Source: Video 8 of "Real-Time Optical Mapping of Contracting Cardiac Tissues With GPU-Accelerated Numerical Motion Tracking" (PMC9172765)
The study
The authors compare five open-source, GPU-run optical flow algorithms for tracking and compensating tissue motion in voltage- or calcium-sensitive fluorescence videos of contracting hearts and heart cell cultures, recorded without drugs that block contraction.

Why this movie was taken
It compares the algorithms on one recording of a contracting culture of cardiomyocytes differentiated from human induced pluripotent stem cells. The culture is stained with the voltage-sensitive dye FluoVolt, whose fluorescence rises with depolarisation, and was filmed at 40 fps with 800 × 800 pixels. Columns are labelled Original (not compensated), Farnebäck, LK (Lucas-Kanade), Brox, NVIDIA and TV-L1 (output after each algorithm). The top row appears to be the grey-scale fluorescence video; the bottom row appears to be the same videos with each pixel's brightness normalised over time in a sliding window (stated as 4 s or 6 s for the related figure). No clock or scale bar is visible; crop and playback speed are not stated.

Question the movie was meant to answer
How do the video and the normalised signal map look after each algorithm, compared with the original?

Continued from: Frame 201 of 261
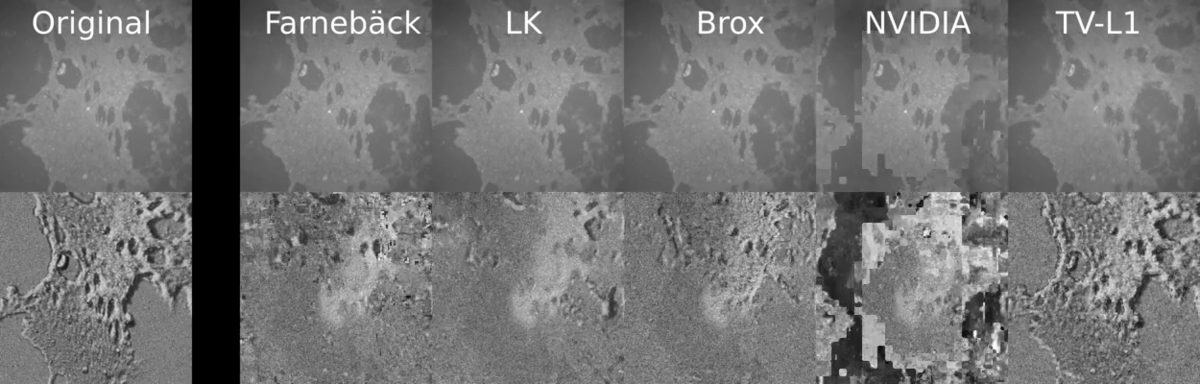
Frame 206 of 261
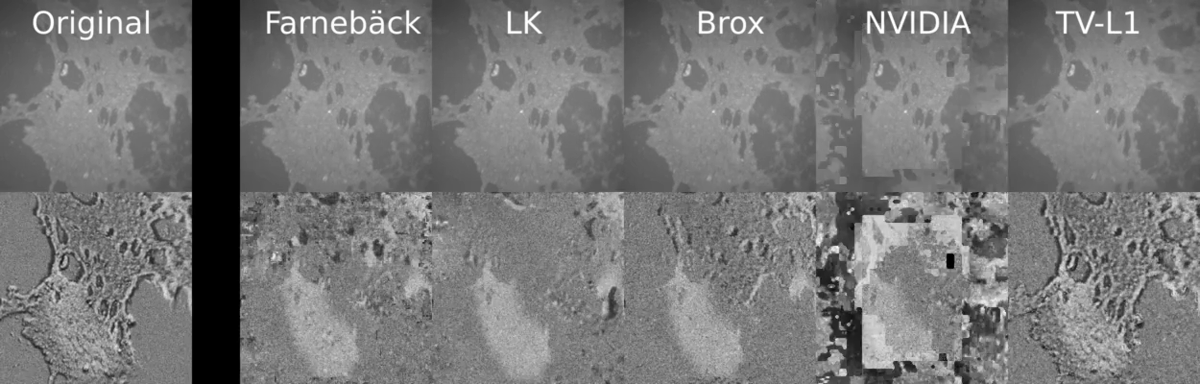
The fourth wave has crossed the lower sheet only slightly more slowly than its predecessors, although it came early. After Farnebäck, LK and Brox, the FluoVolt-bright tip lengthens frame by frame and approaches the bottom of the view in about five frames. Across the whole lower sheet, excitation takes roughly 8% longer than in the first three beats, a difference of less than one frame, and the upper sheet was crossed slightly more slowly too. The shorter rest may have left some sodium channels unrecovered, as happens when heart tissue is re-excited early, but enough were available to excite these cells. The wave again creeps up toward the left-hand hole, which supports fixed tissue structure as the cause of that turn.

Cells behind it repolarise: the arm beside the hole cluster fades within about two frames in LK, separating the patch from the upper sheet, and NVIDIA's centre shows the same shift.

Coarse streaks spread down the lower sheet just behind the front in the uncompensated map and TV-L1, so these cells are contracting. The right-hand gap's rim lightens meanwhile, as the lower cells' shortening probably pulls the upper sheet back down.

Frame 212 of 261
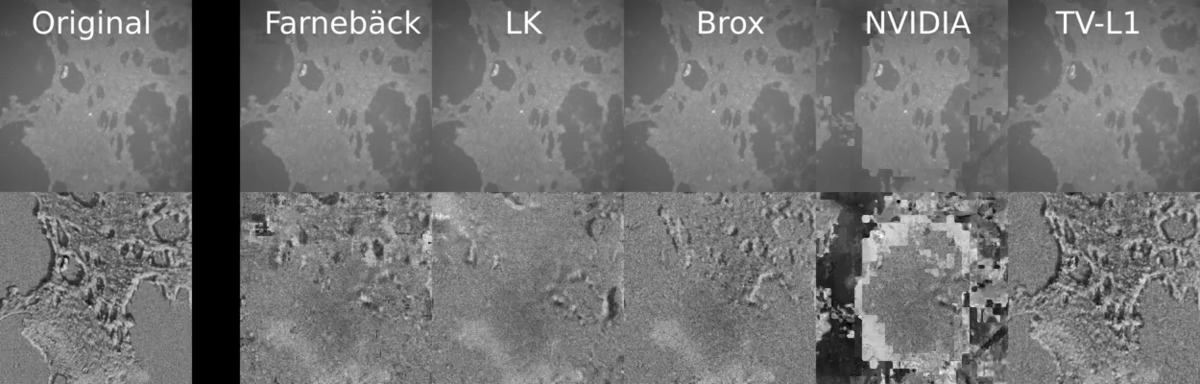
The fourth wave is ending in the lower sheet, with its last cells depolarising before recovery sweeps down behind them. After Farnebäck, LK and Brox, the FluoVolt-bright patch first widens to the sheet's left edge and along the bottom. The cells below the holes then darken, leaving a lower-left strip that fades to a faint remnant.

This remnant comes about 45 frames after the third beat's, matching the early arrival of the front, and still takes about six frames to follow the front's arrival near the bottom. In other heart tissue, an early beat usually has a shorter action potential. Any such shortening here is too small to see at this frame spacing, so calcium and potassium currents had probably recovered well.

In the uncompensated map and TV-L1, lower-sheet streaks soften while thick upper rims persist, so mechanical relaxation again lags behind voltage. LK's bright spot at the upper left has not spread and is probably residual motion.

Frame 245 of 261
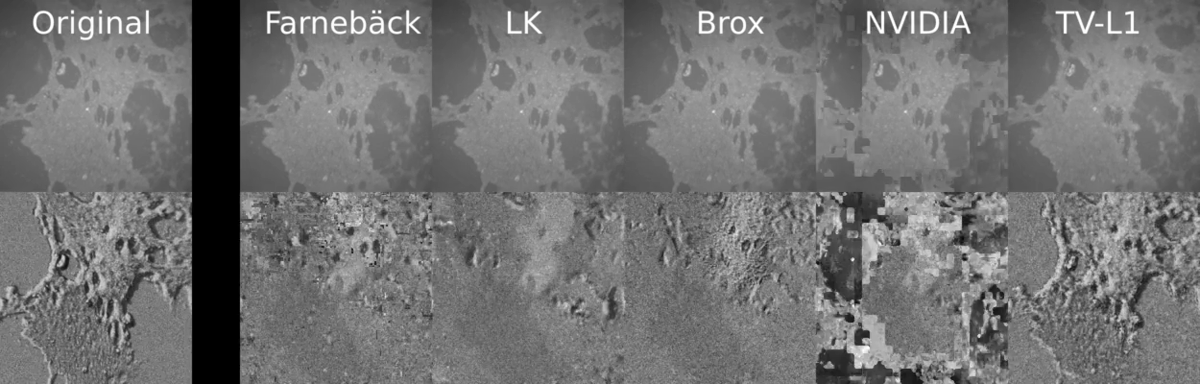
The sheet has recovered, mostly relaxed and started a fifth wave, which has now reached the hole cluster. Repolarisation finishes first: the lower-left FluoVolt remnant vanishes within about five frames, and thick upper rims then thin over the next 15 or so, though the sheet again does not come fully to rest.

Excitation next appears at the top of the view near frame 235, left of centre, in LK, Brox and even the uncompensated map, so it is unlikely to be a tracking artefact. Over the next ten frames LK shows it shifted rightward and down as a band to the hole cluster, while its first site dims, probably repolarising. Farnebäck and NVIDIA's centre share the leading patch; cells below it remain at rest.

The sheet's renewed slide up and left starts one or two frames before the top brightens, so cells beyond the view probably depolarise and contract first. Within the view the order is the usual one: upper cells shorten locally a few frames after they light up, and the right-hand gap's rim turns dark.

The front has not yet come out below the holes, where it already was 44 frames ago. It runs about 48 frames behind the fourth wave, a little more than the last interval but well short of the first two. The pacemaker may be firing faster now, although two short intervals cannot separate this from irregularity.

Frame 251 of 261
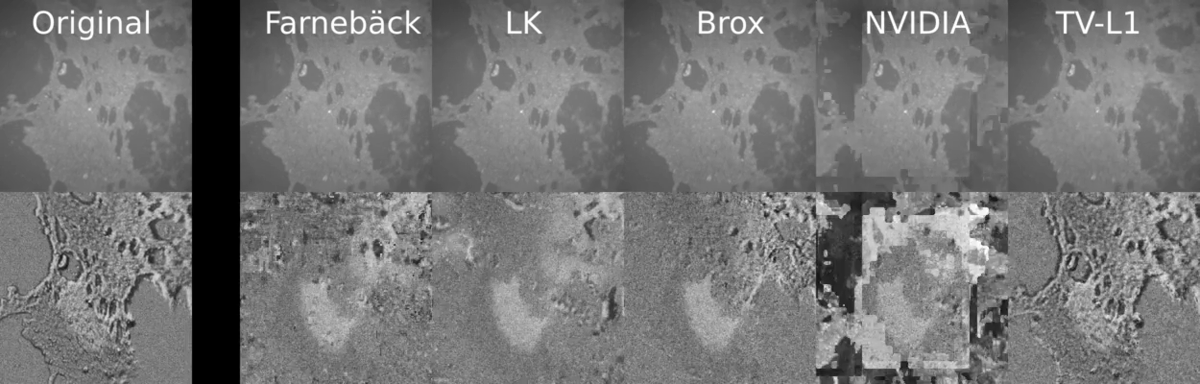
The fifth depolarisation wave has moved from the hole cluster through much of the lower sheet, with repolarisation close behind. After Farnebäck, LK and Brox, the FluoVolt-bright patch advances frame by frame towards the bottom of the view and reaches up towards the left-hand hole, while NVIDIA's centre shows the same path more weakly. The turn has now appeared in all five beats, so the tissue's layout probably sets it. Cells beside the holes, lit first, have already darkened, leaving a curved band whose link to the upper-right glow is thin or broken.

The front is two to three frames short of where the fourth stood 45 frames ago, as expected for a wave that entered about 48 frames after it. After two short intervals in a row, the path still shows no conduction failure, so its sodium channels are probably recovering in time.

In the uncompensated map, the same patch brightens amid coarser relief, showing voltage and contraction together, while cells nearer the lower-left edge keep finer grain. The right-hand gap's rim lightens again as the upper sheet is pulled back.

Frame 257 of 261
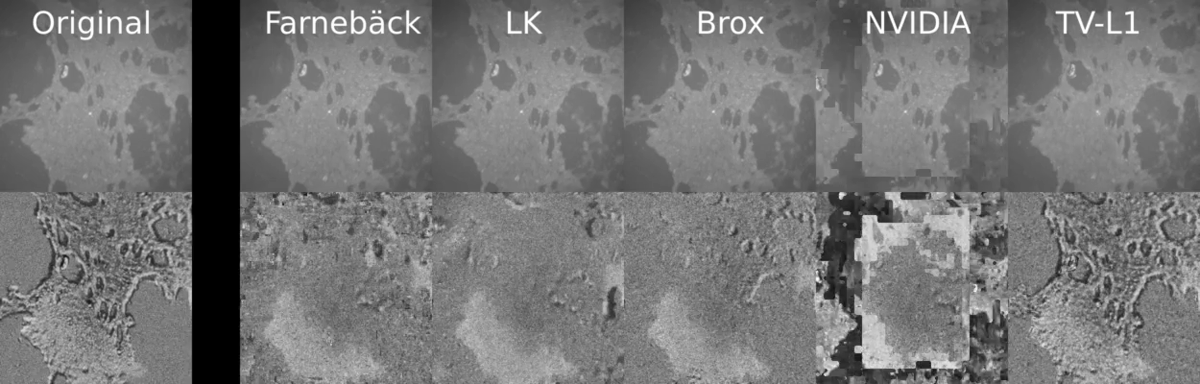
The fifth wave fills the lower sheet, and its back has begun to follow. After Farnebäck, LK and Brox, the FluoVolt-bright patch reaches the bottom of the view within about three frames, while the upper-right glow in LK fades. The patch then widens toward the sheet's left edge, and over the last two frames the mid-sheet cells dim first. These cells are probably repolarising as potassium currents win over calcium current, while those to the lower left and along the bottom stay depolarised.

About 45 frames ago, the fourth beat had already shrunk to a faint remnant here. Most of that lag was present when this wave entered at the top, so it reflects a later start rather than a slow crossing. The lower sheet is crossed at the same pace as in the fourth beat, both about 8% slower than the first three, or less than one frame. Since these are the two beats with short rests, slightly incomplete sodium-channel recovery could explain it.

In the uncompensated map, brighter, coarser relief spreads to the lower-left edge, so those cells are contracting while still depolarised. The path still conducts, with no re-entry visible.

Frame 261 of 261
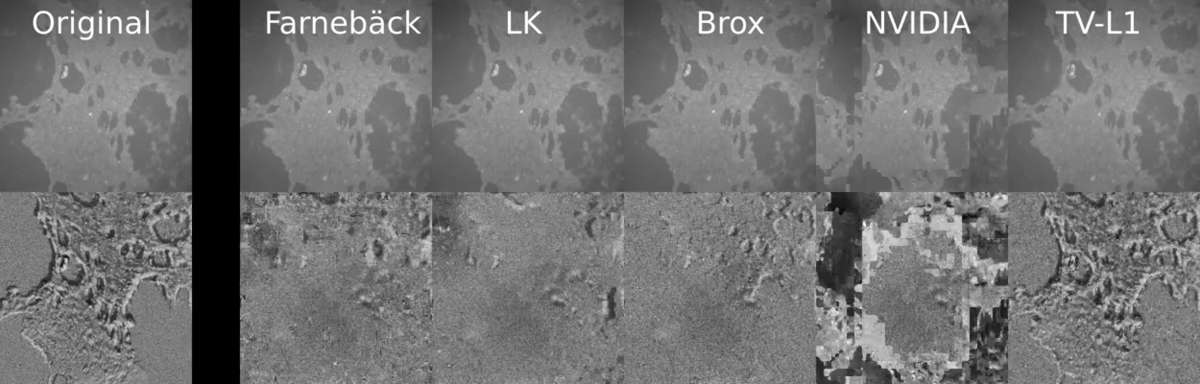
The fifth wave has ended: the lower sheet's cells repolarise within about four frames, in the order they were excited. After Farnebäck, LK and Brox, the FluoVolt-bright patch first loses its mid-sheet side, shrinks to a lower-left and bottom strip, then fades into the background, leaving the centre slightly dark. Potassium currents have probably brought these membranes back near rest. The same glow fades in the uncompensated map, so the trackers did not create this recovery.

The faint remnant comes about 48 frames after the fourth beat's, the same spacing with which the two waves entered at the top, and still about six frames after the front reached the bottom. Conduction and recovery therefore added no measurable extra delay over the fourth beat; the source simply fired slightly later. Local action potentials also kept their length, longer in mid-sheet and shorter along the left edge, despite two short rests.

Contraction again outlasts voltage: the lower sheet was shortest near frame 258, and in the uncompensated map and TV-L1, streaks and thick rims persist once the glow has gone. The movie stops before the sheet relaxes, and NVIDIA's bright border remains a tracking error.

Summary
This sheet of human stem-cell-derived cardiomyocytes beats as an electrically coupled tissue. Five depolarisation waves, reported by FluoVolt, enter at the top of the view, left of centre, near frames 26, 82, 143, 188 and 236. Each spreads through the upper sheet, passes the hole cluster about eight to nine frames later and fans out across the lower sheet, probably through gap junctions. Intervals are about 56, 62, 45 and 48 frames; if each movie frame is one camera frame, that is 1.1 to 1.5 seconds. Cells repolarise in the order they were excited, leaving a lower-left remnant that fades within a few frames (49, 105, 167, 212, 259), probably as potassium currents outweigh calcium current. No re-entry appears.

Local contraction follows local excitation by a few frames. The upper sheet shortens by about 4% while the unexcited lower sheet is stretched by up to 2%; the lower sheet then shortens by about 6% and pulls the upper sheet back past its resting position. Local shortening is nearly gone seven to nine frames after the last cells repolarise, but the whole sheet needs about 25 frames to settle, probably through calcium clearance plus recoil or pull from outside the view. The sheet comes fully to rest before the first three beats only.

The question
The movie answers the question clearly for appearance but only partly for accuracy. In the video row, LK and, inside its block-free centre, NVIDIA hold the sheet almost still; Farnebäck is nearly as steady. Brox is steady below but slips in the upper sheet at the fastest movement, where more than half of the displacement remains. TV-L1 moves almost as much as the original over most of the sheet, and NVIDIA's borders break into blocks. In the normalised maps at frames 157 and 206, LK, Brox and Farnebäck show the same lower-sheet wave, with matching timing. LK leaves the upper sheet smoothest but fails at times beside the right-hand gap; Brox keeps edges and mottling above, and Farnebäck keeps mottling there. NVIDIA shows the wave only in its centre. TV-L1 stays close to the original, where relief mixes with voltage. Frame 138 shows these residues without a wave. Without a contraction-blocked reference, true signal fidelity is untested.

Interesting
The beat interval varies although the route barely changes, and the two waves after short intervals cross the lower sheet about 8% more slowly, less than one frame, with no change in local signal length. One irregular pacemaking region beyond the view could explain the rhythm, and incomplete sodium-channel recovery the slowing. I am confident of the intervals and moderately sure of the slowing, which LK and Brox share. Stepped pacing with faster imaging, with and without a low dose of a sodium-channel blocker, would test the cause.

The sheet starts to move one or two frames before FluoVolt brightens at the top, in at least the three beats that start from rest. Cells beyond the view probably contract first and pull on it, so sheet movement alone does not time local excitation. A wider view would show the source.

In all five beats the wave detours around the left-hand hole, reaching its lower side about ten frames after cells just above it. Gaps or weak coupling probably set this path. Pacing from another side, then staining connexin 43 and actinin in the same sheet, would test it.

The last-excited cells along the left edge stay depolarised about five frames, against seven in mid-sheet. Electrotonic pull from recovering neighbours may shorten them, as reported in rat hearts but not pig ventricle (PMC3792354); a local cell difference is equally possible. Reversing the wave by pacing from that edge would separate the two.

